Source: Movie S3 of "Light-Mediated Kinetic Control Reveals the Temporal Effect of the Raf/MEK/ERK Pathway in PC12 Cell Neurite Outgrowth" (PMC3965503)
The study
The authors build a light-gated system from two plant proteins, CRY2PHR and CIBN, which bind each other under blue light and separate in the dark. They use it to control the timing of Raf/MEK/ERK signalling in cultured cells without growth factors.

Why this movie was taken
It follows Raf1 and ERK2 during maintained light stimulation. NIH 3T3 fibroblasts, serum-starved for 24 h, carry CIBN-CaaX (anchored at the plasma membrane, no fluorescent tag), CRY2PHR-mCherry-Raf1 (red, shows where Raf1 is) and ERK2-GFP (green, labelled Erk-GFP, shows where ERK2 is). Epi-fluorescence, 100× objective; 100 ms blue pulses (about 472 nm) every 30 s both stimulate and image GFP, each followed by a green pulse to image mCherry. Single panel: the first frame is the red channel and the last is the green; how the channels are ordered between them is not stated. Printed clock 0.0 to 61.5 min; both frames read "Light ON". Scale bar 10 µm.

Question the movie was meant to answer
Do Raf1 and ERK2 change their location in the cell during blue light stimulation, when, and for how long?

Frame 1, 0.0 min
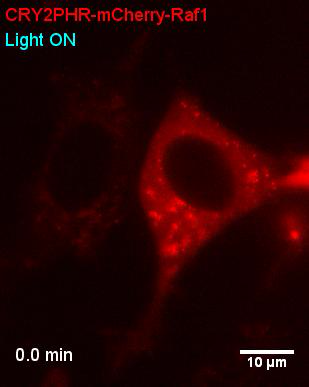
In these fibroblasts, blue light is made to stand in for a growth factor. Normally, receptor-activated Ras-GTP draws Raf1 from the cytosol to the plasma membrane, where Raf1 is activated and phosphorylates MEK. MEK then phosphorylates ERK, which can leave its cytoplasmic anchors and enter the nucleus to act on transcription factors. Here CIBN-CaaX sits at the membrane as an unseen dock, and blue light should make CRY2PHR bind it, carrying Raf1 there without any ligand. The experiment asks whether held recruitment of Raf1 moves ERK2, and for how long, since feedback in this pathway often makes ERK responses transient.

At the start Raf1 is still mostly cytosolic: CRY2PHR-mCherry-Raf1 fills the cell body and its processes, with no continuous enrichment along the cell edge. The nucleus excludes it, as expected for a fusion of roughly 150 kDa, too large to diffuse freely through nuclear pores. Bright puncta cluster in the cytoplasm beside the nucleus; they could be fusion protein in vesicles or lysosomes, aggregates, light-induced CRY2 clusters, or granules that fluoresce by themselves. In the neighbouring cell the signal is several-fold weaker and mostly granular, so it has far less Raf1, and how much is uncertain. Starvation should keep the pathway quiet, but this frame shows neither Raf1 activity nor ERK2.

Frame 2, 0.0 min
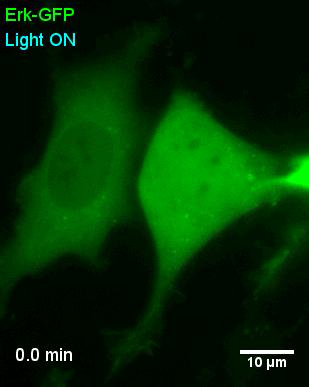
No response can be read yet: the clock is still at 0.0 min, and this frame adds the starting position of ERK2 in the same cells. In the Raf1-rich cell, ERK2-GFP is spread almost evenly through cytoplasm and nucleus, sparing only small nuclear spots that are probably nucleoli. Raf1 is dark in that same nucleus, so out-of-focus cytoplasm cannot explain the ERK2 signal there. In other work ERK crosses nuclear pores by binding nucleoporins directly, and ERK2-GFP does so even in starved fibroblasts (PMC2585810). The neighbour, with little Raf1 and less ERK2-GFP, keeps ERK2 about 12% lower in the nucleus than in the cytoplasm around it, as expected when MEK and other anchors hold it in the cytoplasm.

The difference may arise because abundant ERK2-GFP saturates those anchors, or because overexpressed Raf1 gives some basal signalling; location alone cannot separate them. Most Raf1 puncta show no ERK2 enrichment, so they are not obvious ERK2 stores. A few granules do appear in both signals, most clearly around the neighbour's nucleus; those could be shared vesicles or granules that fluoresce by themselves. A response would therefore be a rise in nuclear ERK2 above each cell's own baseline.

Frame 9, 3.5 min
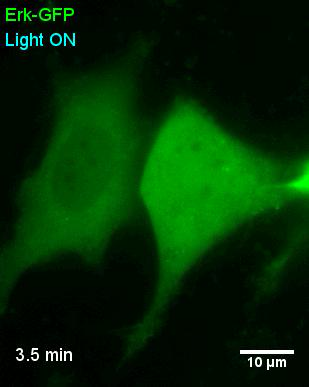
ERK2 has not yet moved into the nucleus after about seven blue pulses. In the Raf1-rich cell, ERK2-GFP is still nearly level between nucleus and cytoplasm, and the neighbour still keeps ERK2 lower in its nucleus. That nucleus looks less sharply bounded, and the nucleolar gaps in the Raf1-rich cell are fainter, but a focus drift softens both cells together, so this is not evidence of import.

A lag is plausible. In other work CRY2 binds CIBN within seconds, whereas ERK import after growth factor builds over minutes, because MEK and then ERK must be phosphorylated and ERK freed from its anchors. Raf1 recruitment cannot be judged from this channel.

The cells' edges are shifting slightly: the Raf1-rich cell's long process loses some of its splayed foot, and the very bright process beside it narrows and withdraws. This could be ordinary fibroblast remodelling, partly exaggerated by focus; nothing ties it to Raf1 signalling.

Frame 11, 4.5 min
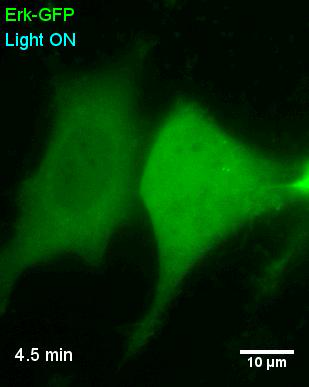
ERK2 may be starting to shift toward the nucleus, but by 4.5 min the change is too small to call. In the Raf1-rich cell, ERK2-GFP in the nuclear region looks at most slightly higher than in the cytoplasm around it, and the nucleolar gaps are fainter. In the neighbour, ERK2 is still lower in the nucleus, though the difference has softened a little. Early import would look like this. So would a change of focal plane, which is likely because two cytoplasmic ERK2-GFP puncta become sharper while the nucleoli blur. A nucleus that keeps gaining ERK2 over later frames would decide it.

Those puncta stay in place and are probably vesicles or small aggregates; whether they coincide with Raf1 puncta cannot be checked here. Near the cell's thin side, a small ring at the margin has become clearer, possibly a membrane fold or vesicle, with no shown link to signalling. The cell outlines hold nearly steady.

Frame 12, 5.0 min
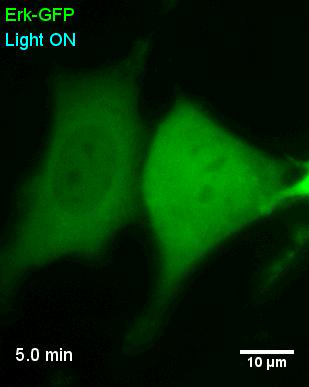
ERK2 still shows no clear move into the nucleus after 5 min of light. With the focal plane now back through the nuclei, the neighbour again has a distinct nucleus holding less ERK2-GFP than its cytoplasm. In the Raf1-rich cell, nucleoplasm and cytoplasm remain nearly level around sharply visible nucleoli. The softened nuclear contrast I raised as possible early import at 4.5 min is therefore better explained by focus. The sharper nucleoli are not import either, since they return in both cells at once and the cytoplasmic puncta fade.

Either ERK phosphorylation and release from its anchors are still building, or the change is too small to see against the out-of-focus light of thick cells. Raf1 recruitment remains unseen in this channel.

The bright process now appears as a broad strand reaching the Raf1-rich cell's margin. A change this large in 30 s, alongside refocusing, is probably mostly a different optical plane rather than growth.

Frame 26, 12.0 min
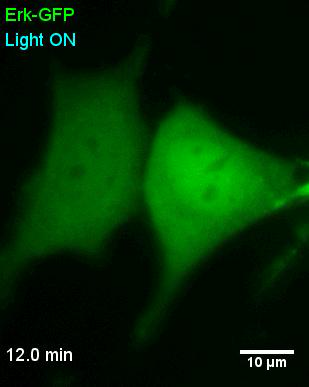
ERK2 is now moving into the nucleus in both cells. In the Raf1-rich cell, ERK2-GFP has risen above the surrounding cytoplasm, outlining the nucleus as a bright oval, while the outer cytoplasm dims. In the neighbour, the nuclear deficit has gone and the nucleus is level with the cytoplasm or slightly above. Focus cannot easily explain this: the nucleoli are again distinct, much as at 5.0 min, yet the nuclear balance differs. The nuclear signal starts to climb between 5.5 and 6 min, an excess is already visible in the Raf1-rich cell by about 8 min, and it is strong by 11 min. The neighbour lags: its deficit still stands at 6 min and is nearly gone by 8 to 10 min.

The nucleus brightens and the cytoplasm dims while the Raf1-rich cell's total ERK2-GFP barely changes, which points to redistribution rather than new ERK2. Probably membrane-held Raf1 has activated MEK, whose phosphorylation of ERK2 frees it from cytoplasmic anchors, so it enters and is held by nuclear partners. The neighbour responds despite little Raf1, perhaps because the cascade amplifies a small input. Raf1 recruitment is not shown here. In the study's EGF movie, cells given the same blue pulses without the Raf1 system lost their nuclear excess while the pulses went on, so blue light alone does not hold ERK2 in the nucleus, though this is not an unstimulated control.

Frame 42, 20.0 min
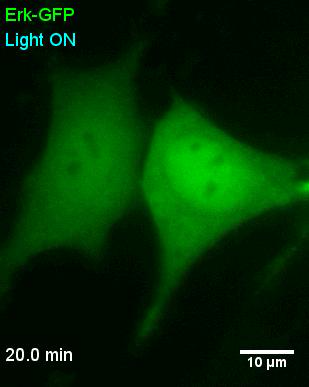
ERK2 stays in the nucleus and accumulates further, so the response has not adapted by 20 min of light. In the Raf1-rich cell the nuclear excess persists throughout and ends stronger, with a clearer nuclear border against dimmer cytoplasm. About two thirds of its final shift had come by 12 min; since then the gain has been slower, approaching a plateau. The excess survives small focus changes, which makes an optical origin less likely still. The nucleoli continue to exclude ERK2, so it gathers in the nucleoplasm.

The neighbour makes about half of its shift in this interval. Its nuclear region, level with the cytoplasm at 12 min, is now about 20% brighter than the cytoplasm just outside, so it too has gained an excess, later than the Raf1-rich cell. Its nuclear border is not crisp, and a thicker cell centre could add to the difference, so the true concentration step is uncertain.

In other work, ERK2-GFP exchanges across the nuclear envelope of stimulated fibroblasts with a time constant near 1.5 min (PMC2585810), so a lasting excess implies a maintained balance of import, retention and export. Probably repeated pulses keep Raf1 at the membrane and MEK active enough to offset phosphatases and feedback, though slow release from nuclear partners could contribute. Neither Raf1 position nor ERK phosphorylation is shown.

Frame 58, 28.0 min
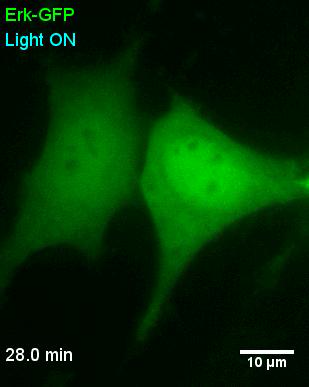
ERK2 holds its nuclear position from 20 to 28 min with little further gain, so the response is reaching a plateau under continued light. In the Raf1-rich cell, ERK2-GFP stays above the surrounding cytoplasm. The excess softens near 24 to 25 min, but bright puncta appear as the nucleoli blur and the contrast is back by 25.5 min, so this is a focus shift rather than a pulse of export. The extra small nucleolus now visible probably reflects the same change of plane. The neighbour keeps the nuclear excess it had gained by 20 min and adds slightly to it, still without a crisp border.

Growth factor does not do this in the same cell type: in the study's EGF movie, the excess in a responding cell peaks near 9 min and is almost gone by 18 min. In other work, ERK restrains the pathway through RSK2 acting on SOS, upstream of Ras, and by inhibiting Raf (PMC9189677). Docking Raf1 directly bypasses receptors and SOS, which may help explain the persistence. Feedback onto Raf1 itself and newly made phosphatases could still act later. Some of those phosphatases can hold inactive ERK in the nucleus, so lasting nuclear ERK2 does not prove lasting activity.

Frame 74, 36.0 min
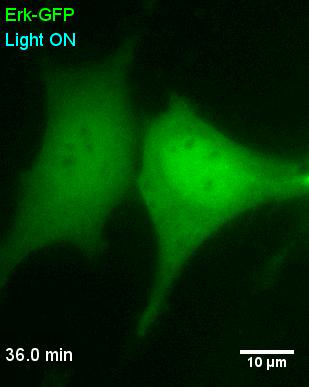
ERK2 stays concentrated in the nucleus from 28 to 36 min, with no loss and at most a slight gain, so the plateau has now lasted well over 15 min under continued light. In the Raf1-rich cell, the ERK2-GFP excess keeps a clear nuclear border, and its small fluctuations track how sharp the nucleoli look, which points to focus rather than bursts of import or export. The neighbour also holds its nuclear excess, now about 30% above the cytoplasm just outside, though its border stays blurred.

In other work, CRY2 takes minutes to return to its dark state (half-time about 5 min, PMC9189677), so pulses every 30 s should keep most of the Raf1 docked and the input nearly constant. ERK can also phosphorylate Raf1 at inhibitory sites, and induced phosphatases can appear within this time. If either is acting here, it has not visibly pulled ERK2 out of the nucleus. Location still cannot show whether that ERK2 remains phosphorylated.

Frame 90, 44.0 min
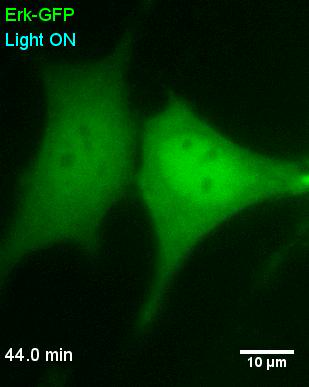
ERK2 remains concentrated in the nucleus from 36 to 44 min, so the plateau continues with no sign of adaptation in the Raf1-rich cell, where ERK2-GFP stays above the surrounding cytoplasm throughout. The nucleoli sharpen from about 41.5 min while the smallest one fades, but the nuclear excess hardly changes, so this is a small focus shift rather than import. The neighbour keeps its nuclear excess. It eases by only a few per cent, too little to separate export from bleaching or focus, and the cell does not dim as a whole.

The nuclear shift has now lasted over 30 min, long enough for induced feedback proteins to appear. One of these, the phosphatase DUSP6, can hold ERK in the cytoplasm; if it is being made here, it is not yet winning. In other fibroblast work, ERK activity that outlasts the first burst of transcription phosphorylates and stabilises newly made c-Fos, so cells can read duration. Such a readout is possible here, but neither ERK activity nor gene expression is shown.

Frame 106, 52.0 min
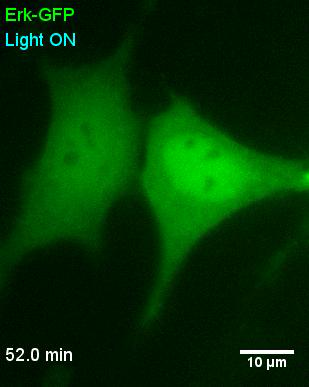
ERK2 is still held in the nucleus from 44 to 52 min, with no sign of adaptation, so the shift has now outlasted its onset by more than 45 min. In the Raf1-rich cell, ERK2-GFP stays above the surrounding cytoplasm throughout. The nuclear border looks slightly crisper at the end, but that is no more than the flicker between neighbouring moments and is not further import. The neighbour's nuclear excess also holds, at about a quarter above the cytoplasm just outside. Both cells keep their overall shape, with no rounding or retraction that would suggest light damage.

Two explanations remain for the persistence. Docked Raf1 may keep MEK active, so that phosphorylated ERK2 is continually replenished as phosphatases remove it. Alternatively, ERK2 may be retained by nuclear anchors, some made during the response, even after dephosphorylation. Steady light cannot separate them. Other work favours continuous input: in the same cell line, blocking MEK lets nuclear ERK2 fall by half within minutes (PMC4023404). In the study's repeated-stimulation movie, a cell that ended one light cycle with nuclear ERK2 began the next without that excess. How fast ERK2 leaves these two nuclei is not shown.

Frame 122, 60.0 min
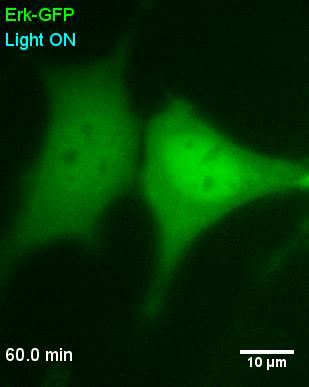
ERK2 is still concentrated in the nucleus after an hour of light, so between 52 and 60 min the response neither adapts nor clearly grows. In the Raf1-rich cell, the nuclear border of ERK2-GFP softens near 56 min as the nucleoli blur, then returns with them by 57.5 min, which fits a brief focus shift rather than export. By 60 min more nucleoli are distinct in the neighbour, so the focal plane passes through its nucleus. Its nucleoplasm is still brighter than the cytoplasm just outside, so neither its excess nor the loss of its early deficit is a focus effect alone.

The whole course is therefore a lag of about 5 min, a rise that is half complete near 10 min in the Raf1-rich cell and 13 min in the neighbour, a levelling-off from about 20 min, and a plateau of about 40 min. In PC12 cells, transient ERK signalling favours proliferation and sustained signalling favours differentiation, so controlling duration matters. Here the input probably sets it: while light keeps Raf1 docked, MEK can offset ERK2 dephosphorylation. ERK2 location alone shows neither step.

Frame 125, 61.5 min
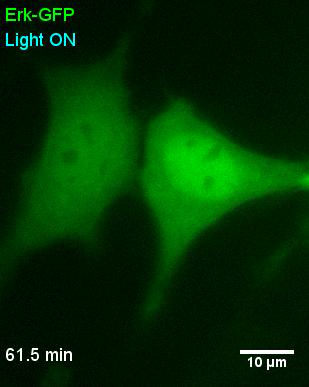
ERK2 is still concentrated in the nucleus when the recording ends at 61.5 min, with no change beyond frame-to-frame flicker since 60 min. In the Raf1-rich cell, ERK2-GFP stays above the surrounding cytoplasm and is still excluded from the nucleoli. The neighbour keeps its nuclear region about a quarter brighter than the cytoplasm just outside, where it began about 12% dimmer.

For ERK2, the movie's question is answered: it enters the nucleus after about 5 min of light and stays there as long as light continues. The system reaches a near-steady distribution rather than adapting, probably because light-docked Raf1 keeps MEK supplying phosphorylated ERK2 against phosphatases. Exchange across the pores could continue unseen at this balance. Relative to its own start, the neighbour shifts about as much as the Raf1-rich cell but a few minutes later, so a little Raf1 may be enough, with a slower start; its blurred nuclear border leaves the true size uncertain. Raf1's own relocation remains inferred here, because the movie shows Raf1 only at 0.0 min. In the study's other movies, the same Raf1 fusion gathers at the cell edge within one to a few minutes of light. The light never goes off in this recording, so it cannot test reversibility.

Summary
Blue light makes CRY2PHR bind membrane-anchored CIBN-CaaX, which should bring Raf1 to the plasma membrane without a growth factor. There Raf1 can activate MEK, and MEK phosphorylates ERK2, releasing it from cytoplasmic anchors to gather in the nucleus. At 0 min Raf1 is mostly cytosolic, with perinuclear puncta, and is excluded from the nucleus. ERK2-GFP is about level between nucleus and cytoplasm in the Raf1-rich cell and about 12% lower in the nucleus of its Raf1-poor neighbour. ERK2 shows no clear shift through 5 min. Nuclear ERK2 then climbs in both cells: an excess is visible in the Raf1-rich cell by about 8 min, and the neighbour's deficit is gone by about 10 min and becomes an excess by 20 min. The shift is half complete near 10 min in the first cell and 13 min in the second. The cytoplasm dims as the nucleus brightens, which points to redistribution. Both cells level off from about 20 min and hold a plateau to 61.5 min, with only a slow upward creep in the Raf1-rich cell. Sustained MEK input probably maintains this, but nuclear retention is also possible; neither MEK nor ERK activity is shown.

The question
The movie answers this partly. For ERK2 the answer is clear in the Raf1-rich cell: it moves into the nucleus after a lag of about 5 min and stays until recording ends, at least 50 min. The frames at 0–5 min show the baseline, 8–12 min the shift, and 20, 44 and 61.5 min its persistence. The neighbour shifts by a similar proportion but a few minutes later; its nuclear border is blurred, so part of its excess could come from cell thickness. For Raf1, this movie does not answer it: only the 0.0 min frame shows Raf1, still cytosolic. The study's other movies show the same fusion gathering at the cell edge within one to a few minutes of light. This recording has no dark phase or unrecruited control. In the companion movies, EGF gives an excess that peaks near 9 min and is almost gone by 18 min under the same blue pulses, so blue light alone does not hold ERK2 in the nucleus. In repeated light cycles the excess is gone at the start of each new cycle, so the shift is reversible.

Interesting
1. The two cells start with different ERK2 distributions and respond at different speeds, yet change by a similar proportion (about 1.4-fold and 1.5-fold in nuclear over nearby cytoplasmic signal). Abundant ERK2-GFP may saturate cytoplasmic anchors, or overexpressed Raf1 may signal before light; low Raf1 may delay the rise. The difference is clear, but its cause is uncertain with two cells. Test: relate baseline, delay and nuclear gain to Raf1 and ERK2-GFP levels across many cells, with and without MEK inhibitor.

2. The Raf1-rich cell slowly narrows. Its long process shortens by about 4–5 µm between 5 and 61.5 min, and the broad arm on its side away from the neighbour thins from about 9 to 6 µm between 12 and 60 min, while its nucleus moves little. The neighbour's nucleus shifts by about 3 µm. ERK promotes adhesion turnover in other cells, so this could be a response, but ordinary remodelling, dimming or focus could contribute. Confidence is low. Test: track a membrane marker under light with MEK inhibitor or without CIBN.

3. The Raf1 image shows perinuclear puncta at the start, most without matching ERK2 enrichment, though a few granules appear in both signals. They could be vesicles, aggregates, light-induced CRY2 clusters or self-fluorescent granules; in another movie of the study a cell without diffuse Raf1 signal has similar granules. Their presence is clear; their nature is a guess. Test: image mCherry before any blue light and in untransfected cells, with lysosome and endosome markers.

